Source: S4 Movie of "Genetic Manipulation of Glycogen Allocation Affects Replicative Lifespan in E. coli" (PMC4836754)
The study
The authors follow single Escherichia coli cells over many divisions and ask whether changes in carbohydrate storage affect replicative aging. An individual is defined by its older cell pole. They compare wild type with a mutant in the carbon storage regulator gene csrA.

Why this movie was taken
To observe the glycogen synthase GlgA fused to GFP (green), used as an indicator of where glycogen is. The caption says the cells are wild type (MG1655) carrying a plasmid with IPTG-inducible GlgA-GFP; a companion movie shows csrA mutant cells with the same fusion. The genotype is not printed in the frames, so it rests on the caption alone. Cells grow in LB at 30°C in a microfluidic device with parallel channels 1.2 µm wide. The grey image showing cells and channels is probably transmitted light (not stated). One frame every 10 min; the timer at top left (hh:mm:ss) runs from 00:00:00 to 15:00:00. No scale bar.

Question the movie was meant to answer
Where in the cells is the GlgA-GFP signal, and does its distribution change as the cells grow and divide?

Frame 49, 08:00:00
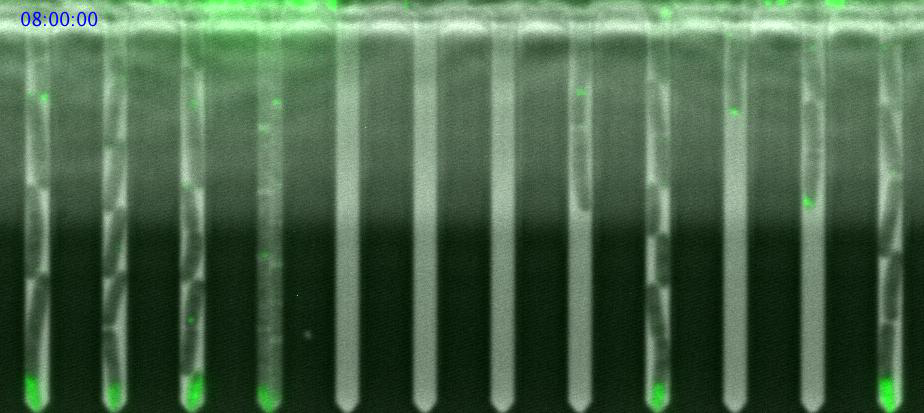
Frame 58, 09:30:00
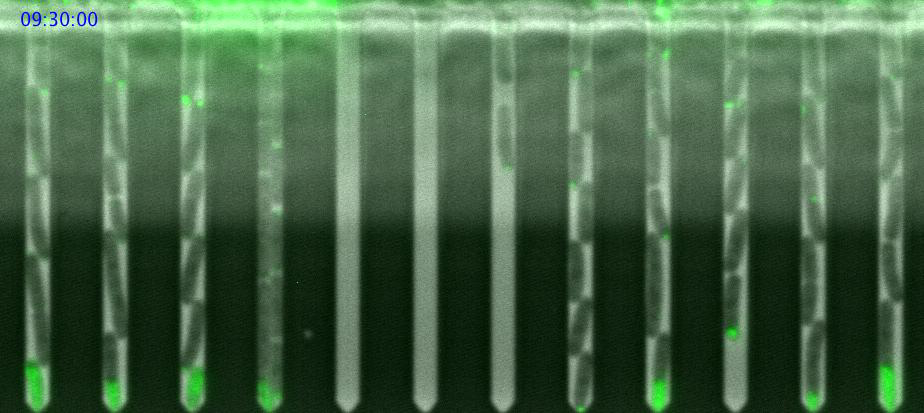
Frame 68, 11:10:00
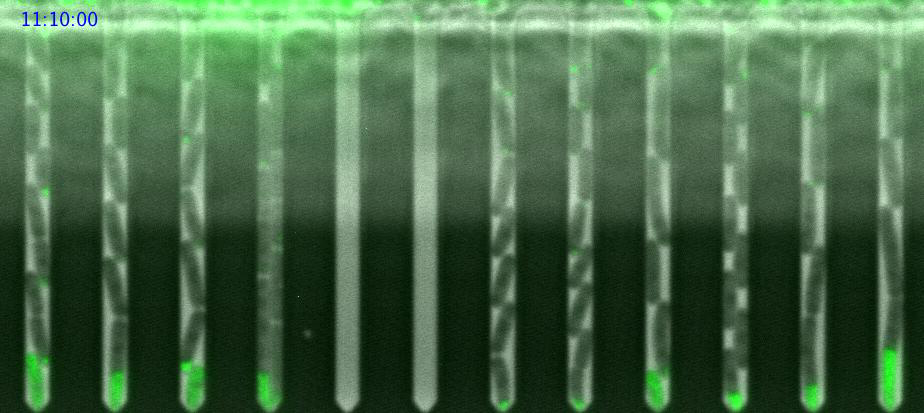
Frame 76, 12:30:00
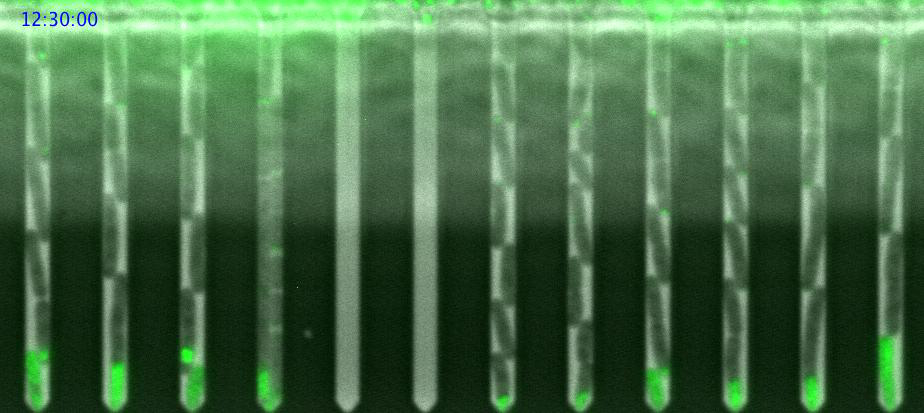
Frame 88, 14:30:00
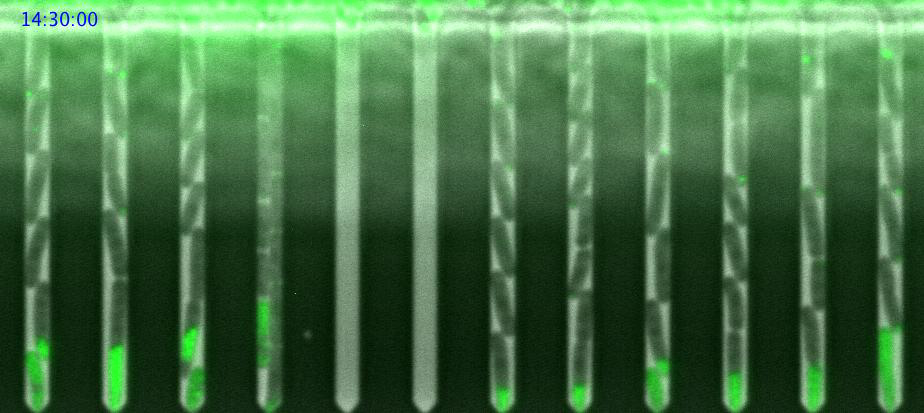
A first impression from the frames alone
Old-pole cells described as wild type arrest after division leaves them nearly filled by GlgA-GFP, and the fusion signal stops rising with growth. Seen: in four original channels a septum falls at the cap edge, and the short cell left at the closed end does not divide again and soon stops lengthening, while the rest of the file keeps growing. GlgA-GFP rises up to the cut and then levels off, although closed-end cells that still divide (second, and last until 12:20) keep brightening. Established knowledge: E. coli mother cells normally keep dividing for many generations in such devices, so serial arrest within 7 to 12 h is unusual. Inference: slow growth did not concentrate the fusion. Either the deposit leaves too little cytoplasm or no chromosome, or the overproduced fusion is itself toxic at this pole.

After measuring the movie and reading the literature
Tagged wild-type bacteria also stop dividing at old poles
In 4 of 5 original channels of bacteria described as wild type but carrying a fluorescent glycogen-making enzyme, the enzyme piled up at the oldest cell end until a division cut the pile off as a small cell that lengthened a little and was not seen to divide again, much as the paper describes for a glycogen-overproducing mutant.

First, what cannot be tested: this movie has no DNA marker, and the paper offers no film of untagged or GFP-only wild type and no inactive fusion. Why the cells stop is therefore inference; that they stop is seen.

The paper shows that csrA mutants, which overproduce glycogen, fill their oldest pole and stop dividing. This companion movie, described as wild type with GlgA-GFP, serves for one sentence: polar signal, to a lesser extent.

In 4 of 5 scorable original channels the closed-end cell divides regularly while a green cap lengthens at its old pole; then a septum falls at the cap edge (frames 43, 56, 59, 75) and no further division follows for 2.7-7.8 h. The fifth, channel 2, is not cut by the end although its cap is among the largest. Of four channels loaded later, one is cut at frames 88-89, too late to follow. The cut-off cell lengthens modestly before nearly stopping. GFP climbs before the cut and is flat or falling afterwards, except for a slight two-hour rise in channel 9; dividing closed-end cells brighten in the same light. Bleaching could hide residual synthesis, since arrested csrA cells fade.

Total fusion does not decide arrest: cuts came at 532 to 1401 units, while channel 2 divided near 1450 and channel 10 near 620. Concentration is harder to dismiss. In csrA it is high at last divisions (S6), and a cell left nearly full of deposit has a high concentration by construction. I favour geometry: the deposit goes to one cell, and once cut off the sharp cap spreads through it, as though whatever confined it, most simply the nucleoid, had gone. In csrA the chromosome is lost at this step.

The paper reports that untagged wild-type bottom cells do not stop. If the baseline were as high as 10%, four or more of five would have a chance of about 0.0005 (my arithmetic, treating channels as independent). The fusion or its plasmid is the likely cause, unless the file is mislabelled; the compact cap and about 11 divisions in channel 3 make that unlikely.

The kind of event is known. The source plots it in csrA with the same fusion (Fig 3, S5, S6), and a 2025 paper shows polar glycogen pushing the nucleoid and skewing division in wild type. What I did not find is a report that reporter-bearing wild-type cells share this fate. It leaves the paper's main result standing, because untagged csrA cells arrest and deleting glgA rescues them. An inactive fusion, a glycogen-less host and a DNA marker would settle cause and material.

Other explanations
1) Toxicity of the fusion, about 15%. For: untagged wild type rarely stops; high concentration accompanies last divisions. Against: cells with more total fusion divide; arrest begins at a septum. Untested: inactive fusion, IPTG series.
2) Protein inclusion body rather than glycogen as the material, about 35% (compatible with the best reading). For: plasmid expression; no granules in untagged wild type by electron microscopy. Against: the cap spreads after the cut. Untested: glycogen stain.
3) File mix-up (really csrA), about 7%. For: same fate; genotype not in the frames. Against: compact cap and about 11 divisions (ch3, by eye) against a csrA median of 4.
4) Bleaching or clipping makes the GFP plateau, about 15% for the plateau alone. For: arrested csrA cells fade after their peak, so low residual synthesis could be hidden; saturation exists. Against: dividing cells brighten in the same frames.
5) Closed-end starvation or crushing, under 5%. Against: ch2 divides there to about frame 88 and ch12 to frame 75.

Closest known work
Nearest: PMC4836754 (source, opened, checks and figures): same build-up, filling, small last-division cell and arrest, with DNA loss, in csrA. Differs: strain, and wild type is said not to stop.
PMC12706056 (EMBO J 2025, opened, passages): wild-type mother cells build up glycogen at the old pole, nucleoid pushed aside, asymmetric division in transition phase, seen with a CBM20 sensor. Same geometry; differs in growth phase and probe; the passages read describe no arrested filled cell.
Not opened, abstracts only: PMC6147132 (minicells remove damaged protein in a minC mutant), PMC3636022 (nucleoid crowding sends aggregates to poles), PMC2957392 (overproduced fusion forms aggregates).
Left as new: 4 of 5 original closed-end cells described as wild type, carrying GlgA-GFP in steady growth, end in the csrA-like fate.

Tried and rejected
First cap measure merged the neighbour's deposit with the arrested cell, so arrested cells seemed to brighten; replaced by side-column lengths and fixed regions. Late ch1 lengths of 20 px and ch3 values above 60 px are tracing failures and not used. A fixed total-GFP threshold for arrest fails: totals at the cut range from 532 to 1401 and some dividing cells exceed them. My earlier statement that no late-loaded channel was cut was wrong: ch11 is cut at frames 88-89. Literature searches for fusion-driven mother-cell arrest found no match.

